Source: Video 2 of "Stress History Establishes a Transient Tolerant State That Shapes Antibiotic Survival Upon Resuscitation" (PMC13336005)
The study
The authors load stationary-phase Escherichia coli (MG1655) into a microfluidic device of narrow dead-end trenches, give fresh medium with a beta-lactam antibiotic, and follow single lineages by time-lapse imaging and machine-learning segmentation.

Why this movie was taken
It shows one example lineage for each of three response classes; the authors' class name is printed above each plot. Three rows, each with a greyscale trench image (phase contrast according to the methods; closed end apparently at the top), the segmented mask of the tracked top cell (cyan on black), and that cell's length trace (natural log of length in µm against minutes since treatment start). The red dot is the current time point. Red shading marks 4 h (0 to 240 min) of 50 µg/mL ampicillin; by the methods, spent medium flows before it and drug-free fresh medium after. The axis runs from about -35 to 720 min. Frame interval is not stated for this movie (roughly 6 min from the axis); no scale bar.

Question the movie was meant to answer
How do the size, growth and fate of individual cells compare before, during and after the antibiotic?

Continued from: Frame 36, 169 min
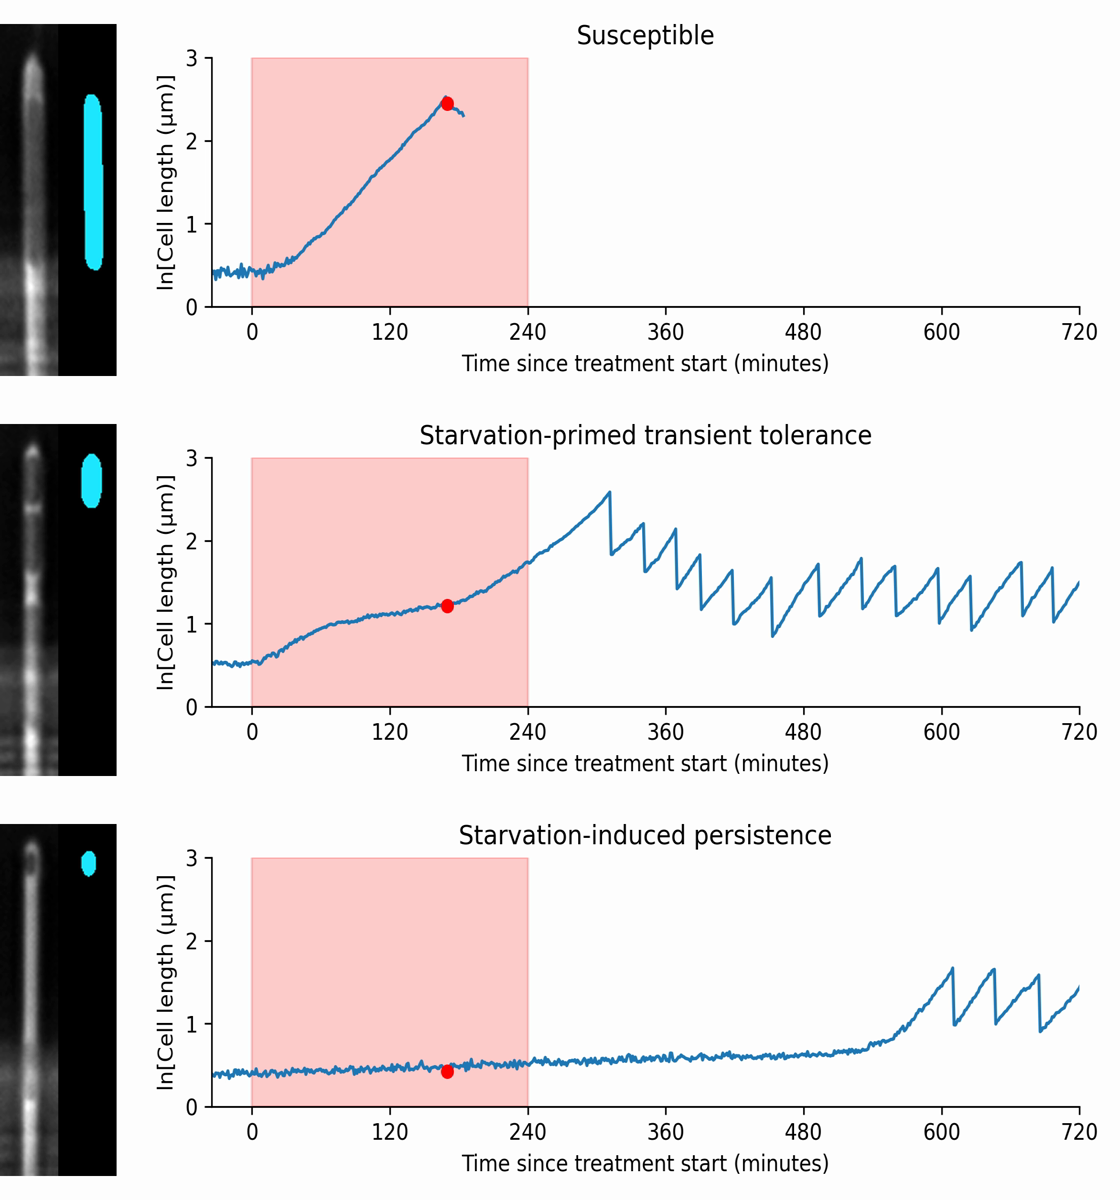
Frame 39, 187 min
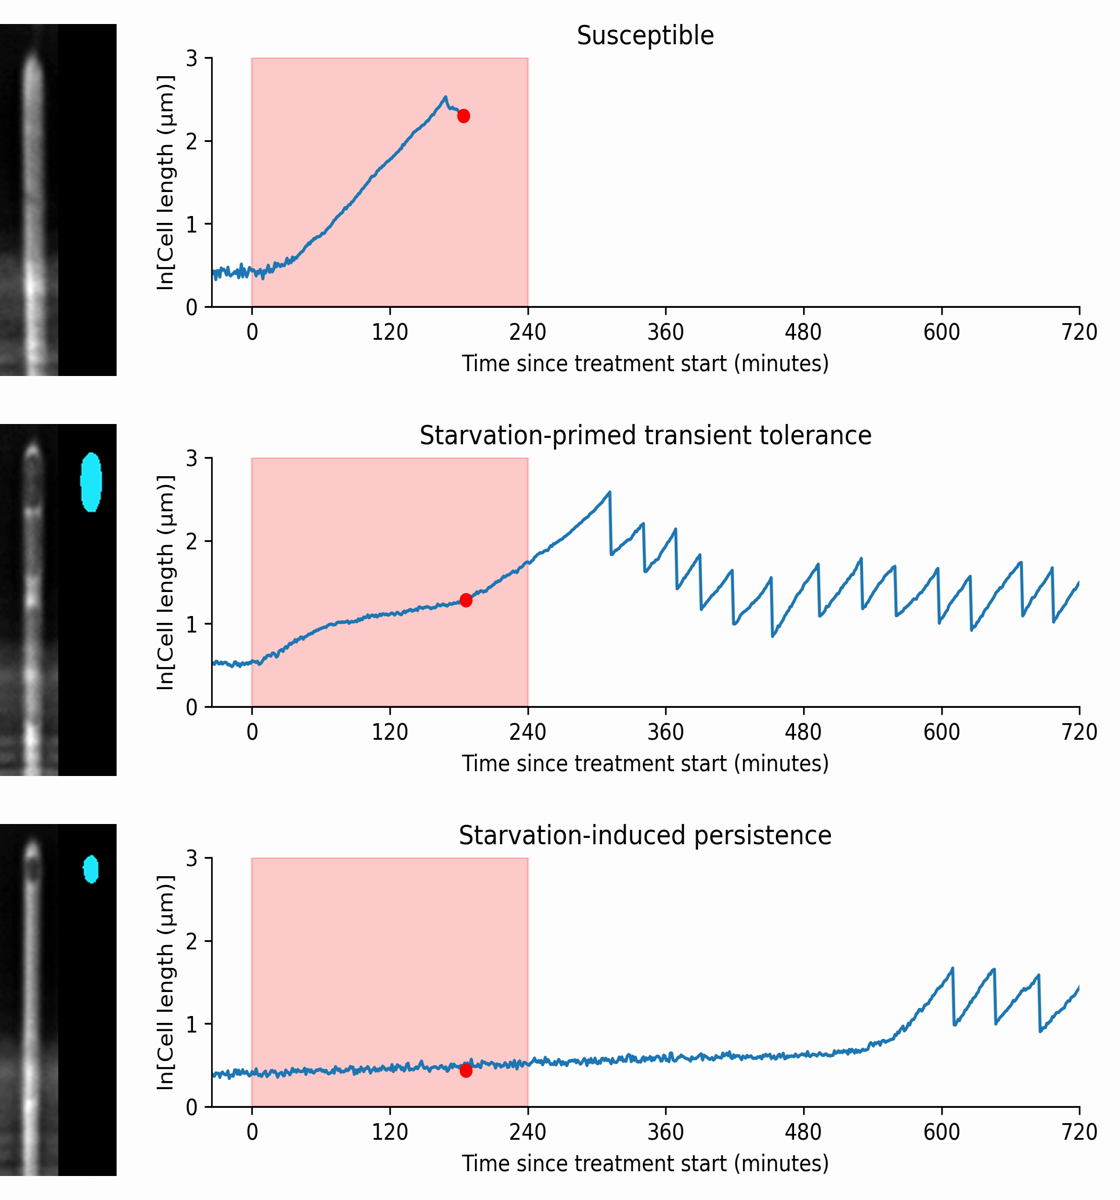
The susceptible filament is now only a fading ghost, and it is gone by 187 min, about three hours into ampicillin and with an hour of treatment left. It shortens from ln length 2.45 to about 2.30 (11.6 to 10 µm), losing roughly half its contrast by 175 min, and between 181 and 187 min its outline disappears, leaving that stretch nearly as bright as empty trench. Paling before disappearance favours lysis over washout of a living cell. Turgor has probably been lost, letting the remaining envelope shrink, although segmentation of a fading ghost could exaggerate the shortening. No bulge is resolved, so the site of rupture is unknown.

The tolerant cell's immediate neighbour also fails. It had stalled and shortened to about 3.7 µm, and between 181 and 187 min it pales abruptly in place. The tolerant cell beside it remains dark and intact, edging from about 1.22 to 1.28 (3.4 to 3.6 µm). It has survived by growing slowly under the drug, not by staying dormant, whereas its faster-growing neighbours have not. The persister fluctuates between 0.43 and 0.48, around an average that has crept to about 0.48.

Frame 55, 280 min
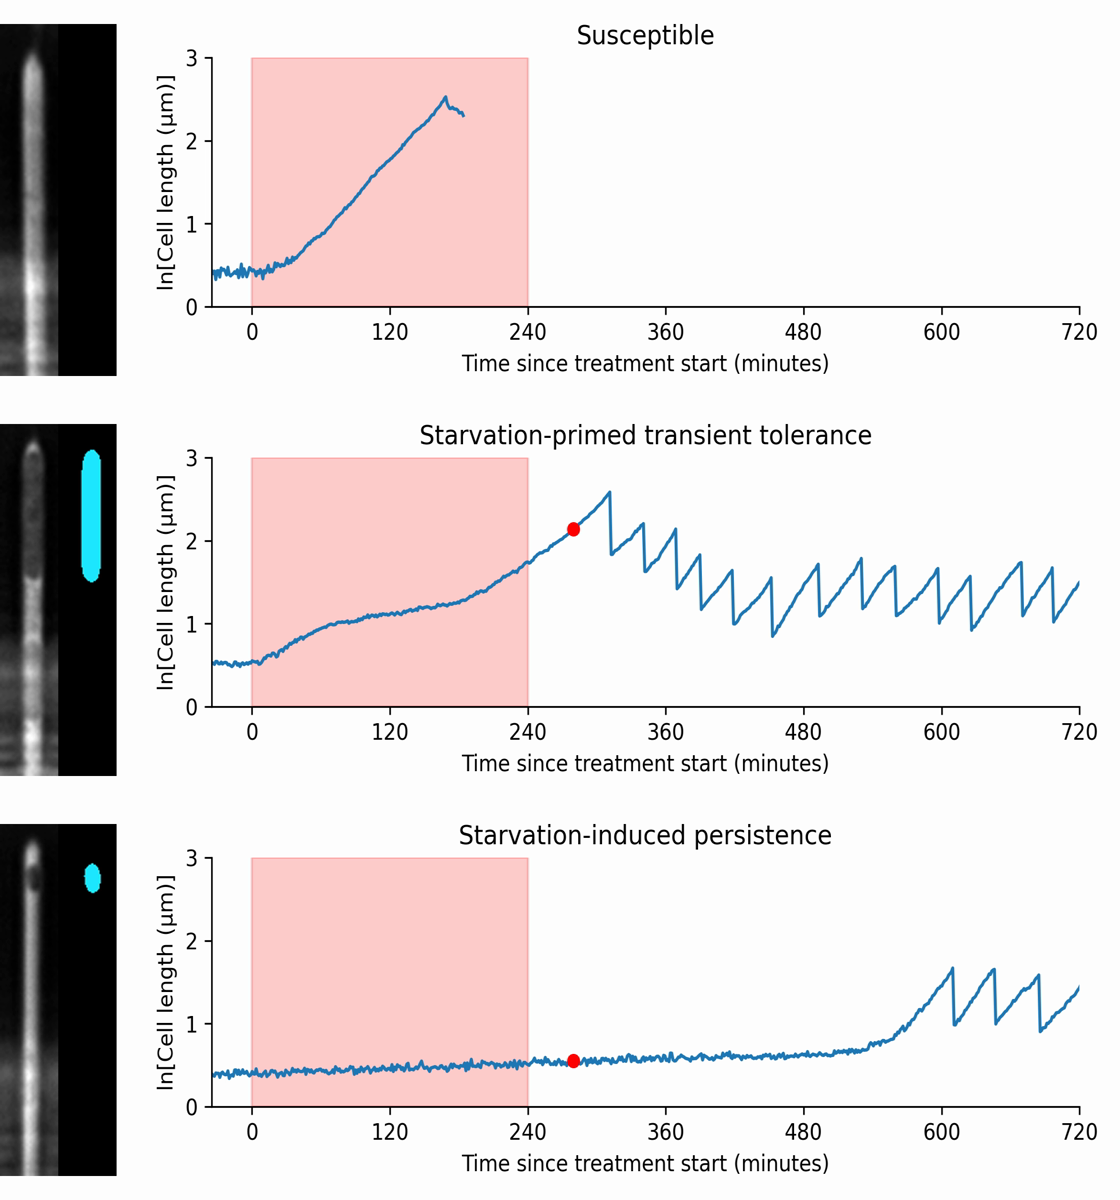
The tolerant cell releases its brake while ampicillin is still flowing. It speeds up from about 180 to 190 min, doubling about every 80 to 90 minutes during the last hour of drug and about every 70 minutes after the 240 min switch, with no clear jump there. Drug removal therefore cannot have triggered the acceleration, which more likely reflects a fading stress programme or repaired wall synthesis. The cell goes from ln length 1.28 to 2.14, or 3.6 to 8.5 µm, staying dark and intact. It is still undivided 40 minutes after the switch, probably because acylated PBP3 or SOS still blocks septation.

Its immediate neighbour's remnant pales further, nearly to empty-trench brightness by about 234 min, and the tolerant filament elongates into the vacated space. The tracked cell is now the only dark cell in this part of the trench.

My earlier note that it survived by growing slowly needs limiting: it grew faster through the last hour of drug. Its restraint may have only postponed wall failure until the drug left, since the susceptible cell filamented for over two hours before lysing.

The persister rocks loosely and reaches about 0.55, from a starting 0.40. This drift clearly exceeds its noise, so very slow growth or swelling is likely.

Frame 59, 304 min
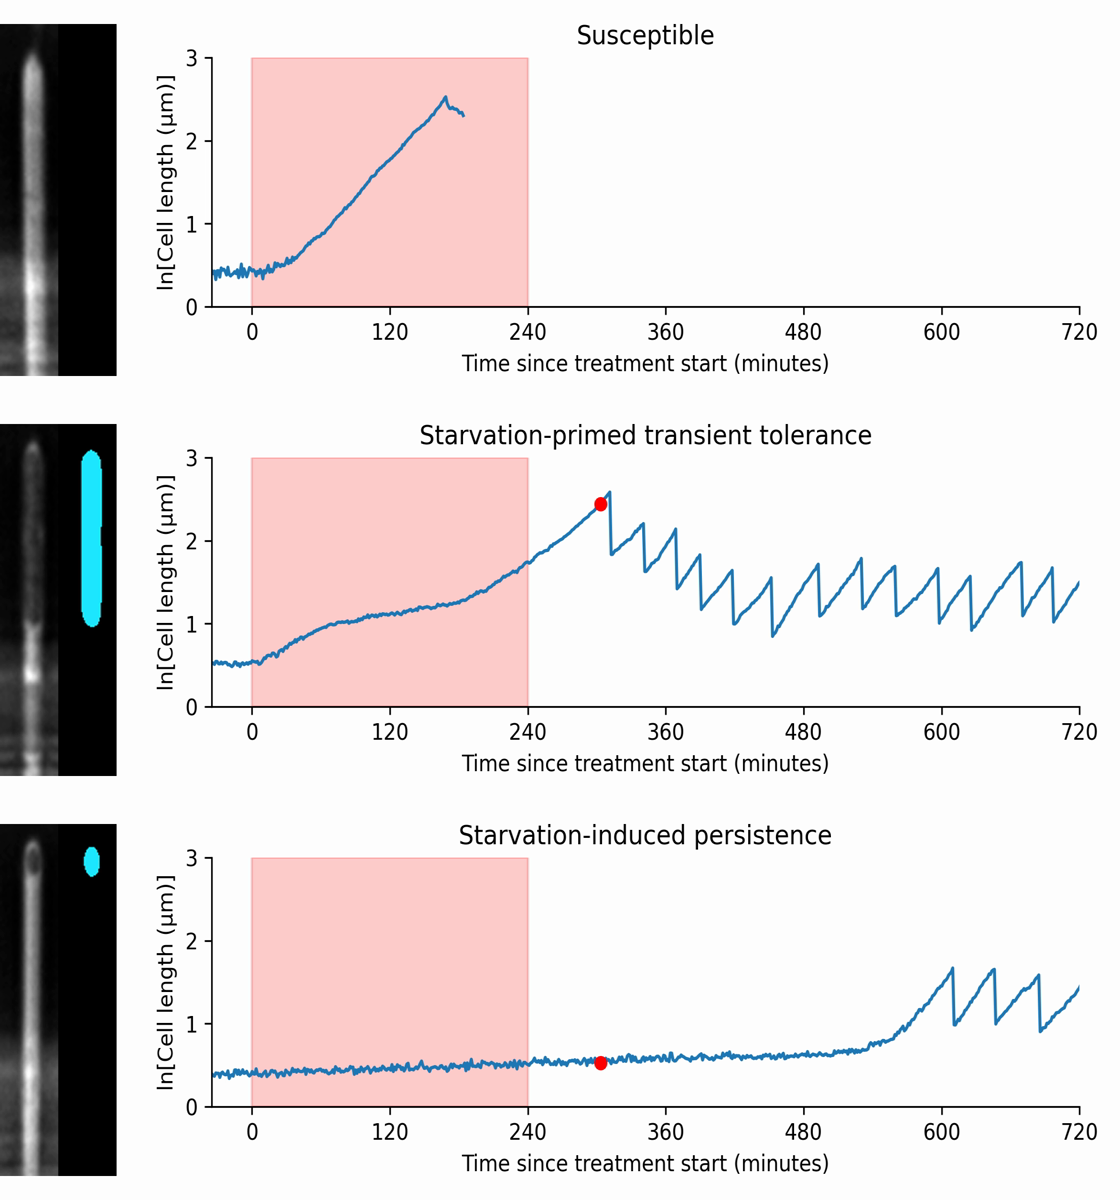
The tolerant cell has recovered elongation but not yet division. It grows steadily from ln length 2.14 to 2.44, or 8.5 to 11.5 µm, doubling about every 55 minutes, somewhat faster than before. Its volume has roughly doubled since ampicillin was removed, so newly made penicillin-binding proteins are probably replacing or diluting the acylated ones. No constriction is resolved 64 minutes after the switch. PBP3 may still be too inhibited to build a septum, or SOS may be holding division back.

The cell now approaches the length at which the susceptible filament failed (about 12 µm), yet stays dark and intact. Length alone is therefore unlikely to cause lysis; the wall's condition probably matters more.

The persister shifts to the closed end but stays near 0.50 to 0.55, with no resolvable growth. Five hours of fresh medium, the last one drug-free, have not woken it, so its arrest probably reflects an internal state left by starvation.

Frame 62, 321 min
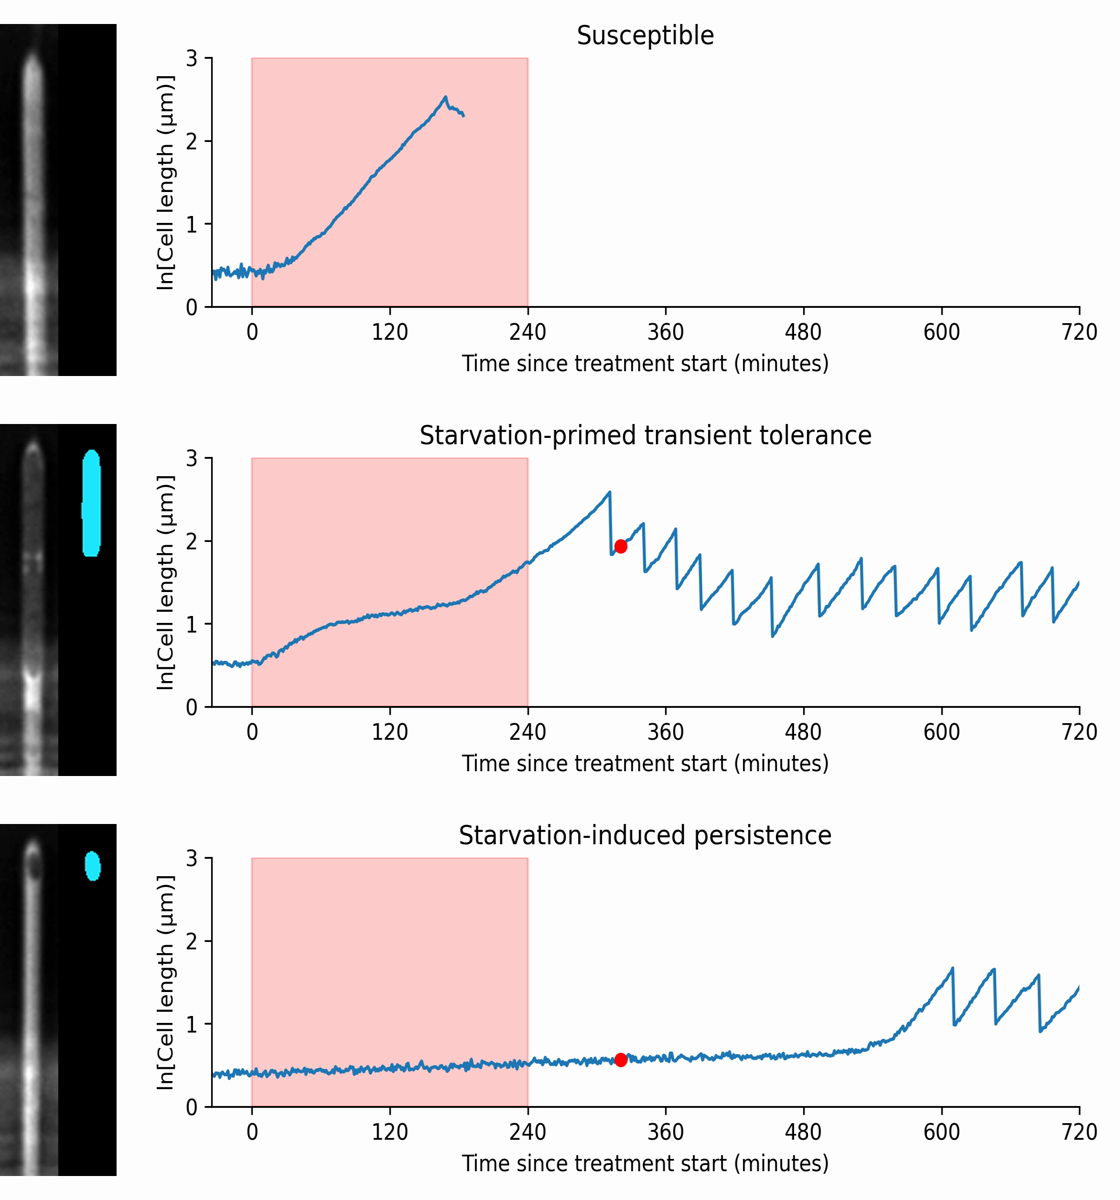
The tolerant cell completes its first division between 309 and 315 min, about 70 to 75 minutes after ampicillin was removed. Its filament reaches ln length near 2.55 to 2.6 (about 13 µm), and the tracked half then measures about 1.85 (6.4 µm). A paired notch and blunt new end lie near the middle, with a dark, intact sister of similar length just outward. Near-equal partition suggests that Min and nucleoid positioning still guide FtsZ, with PBP3 again crosslinking septal wall.

Septum building usually takes longer than a few minutes, so my doubt about PBP3 at 304 min was probably too strong: septation may already have begun below resolution.

The tracked half grows on to about 1.93, near its earlier rate, so division did not interrupt elongation. The filament also outgrew the susceptible cell's peak without lysing, further weakening length alone as the cause of death. The persister tilts but stays near 0.55, still arrested.

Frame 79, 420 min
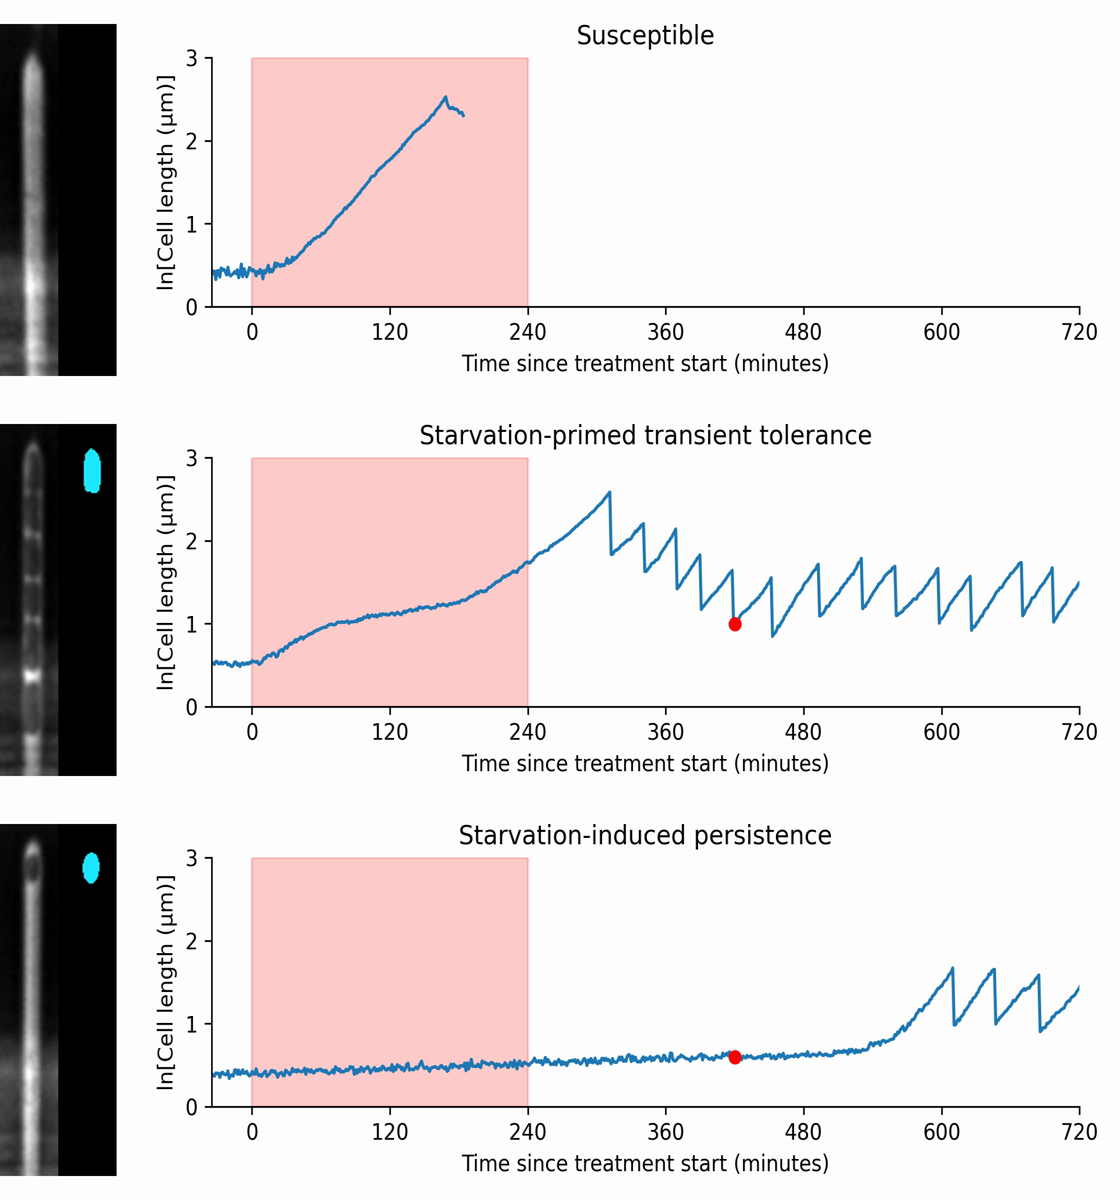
The tolerant lineage is working off its excess length by dividing faster than it doubles. The tracked cell divides four more times, near 340, 368, 390 and 418 min, or every 22 to 29 minutes. Its elongation speeds up to a doubling time of roughly 35 to 40 minutes, so each newborn is shorter than the last: length at birth falls from about 6.3 to 2.7 µm.

Each generation adds only about 2 to 3.5 µm before a near-midpoint split. This resembles the "adder" size control known in *E. coli*, in which roughly constant added length halves any excess each generation without the cell sensing its total size. Regularly spaced septa separate dark descendants along the trench, so the whole visible family, not only the tracked cell, appears viable. PBP3 and the Z-ring machinery are probably working normally, and any SOS block has lifted.

The persister averages about 0.57 near the start of this interval and 0.61 at its end. Single readings scatter by about 0.015, so this continued drift of roughly 4% is small but resolvable. Three drug-free hours have still not restored rapid growth, though its cumulative gain is now about 20%.

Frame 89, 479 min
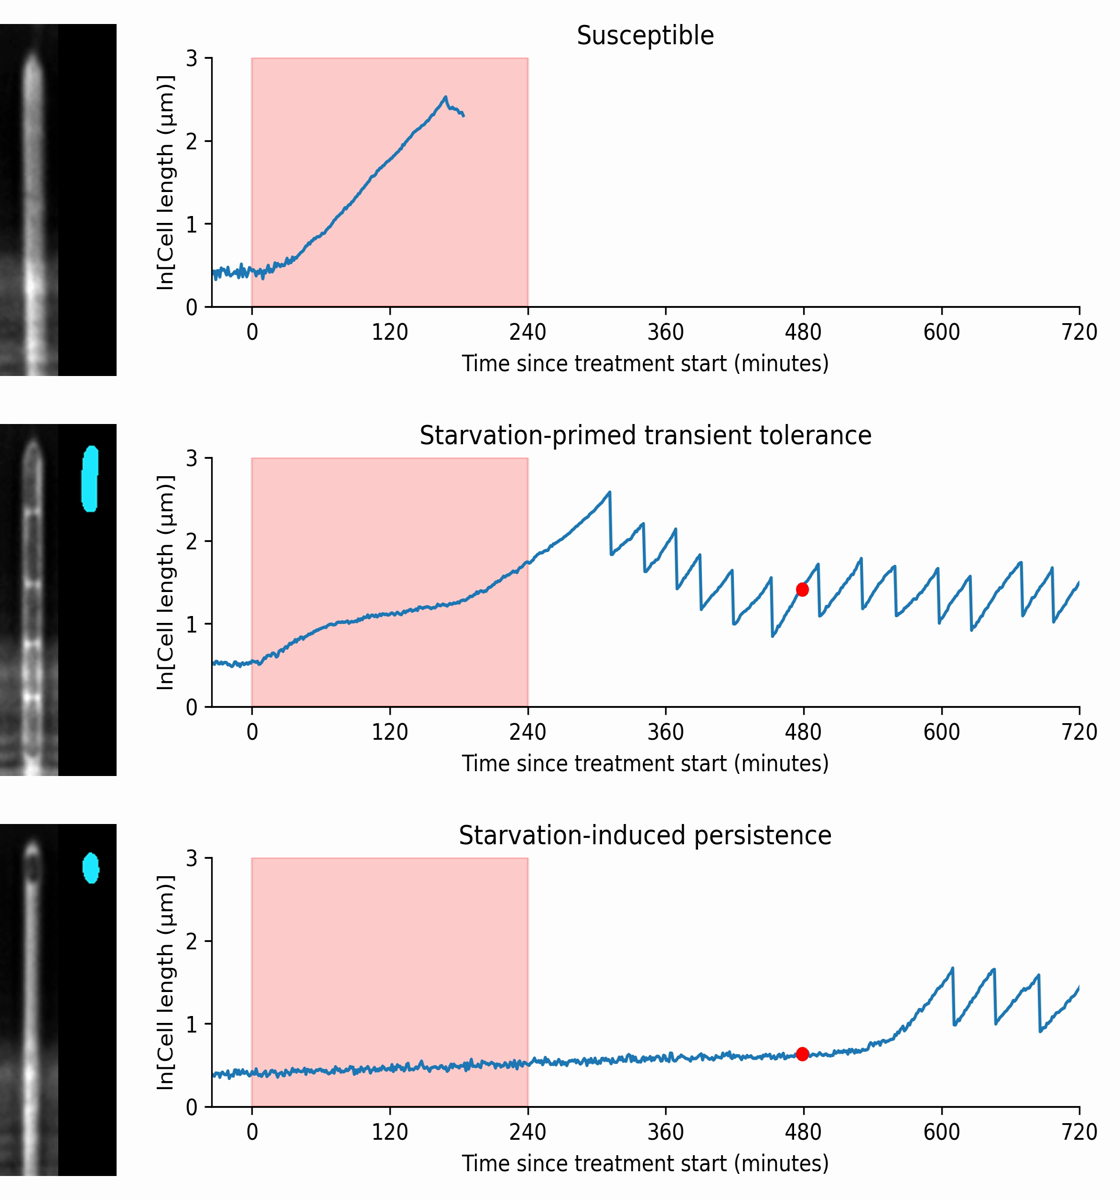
The tolerant lineage has nearly finished shedding its filament's excess length, and division is coming back into balance with growth. The tracked cell lengthens from 2.7 to about 4.7 µm, divides once near 452 min, and leaves a newborn of about 2.3 µm. That cycle lasts about 34 minutes, longer than the previous 22 to 29. Under adder control, shortening should level off once birth length matches the roughly 2 to 3 µm added per cycle, and this newborn sits near that point.

The newborn reaches about 4.1 µm by 479 min without dividing, doubling about every 30 to 35 minutes. Its wall and ribosome synthesis therefore show no sign of lasting ampicillin damage, and its dark, septum-separated relatives still fill the trench.

The persister remains a compact, dark oval near ln length 0.60 to 0.64. Nearly four drug-free hours have not ended its arrest, but its retained contrast suggests an intact envelope. Whether it can regrow is not settled by this interval.

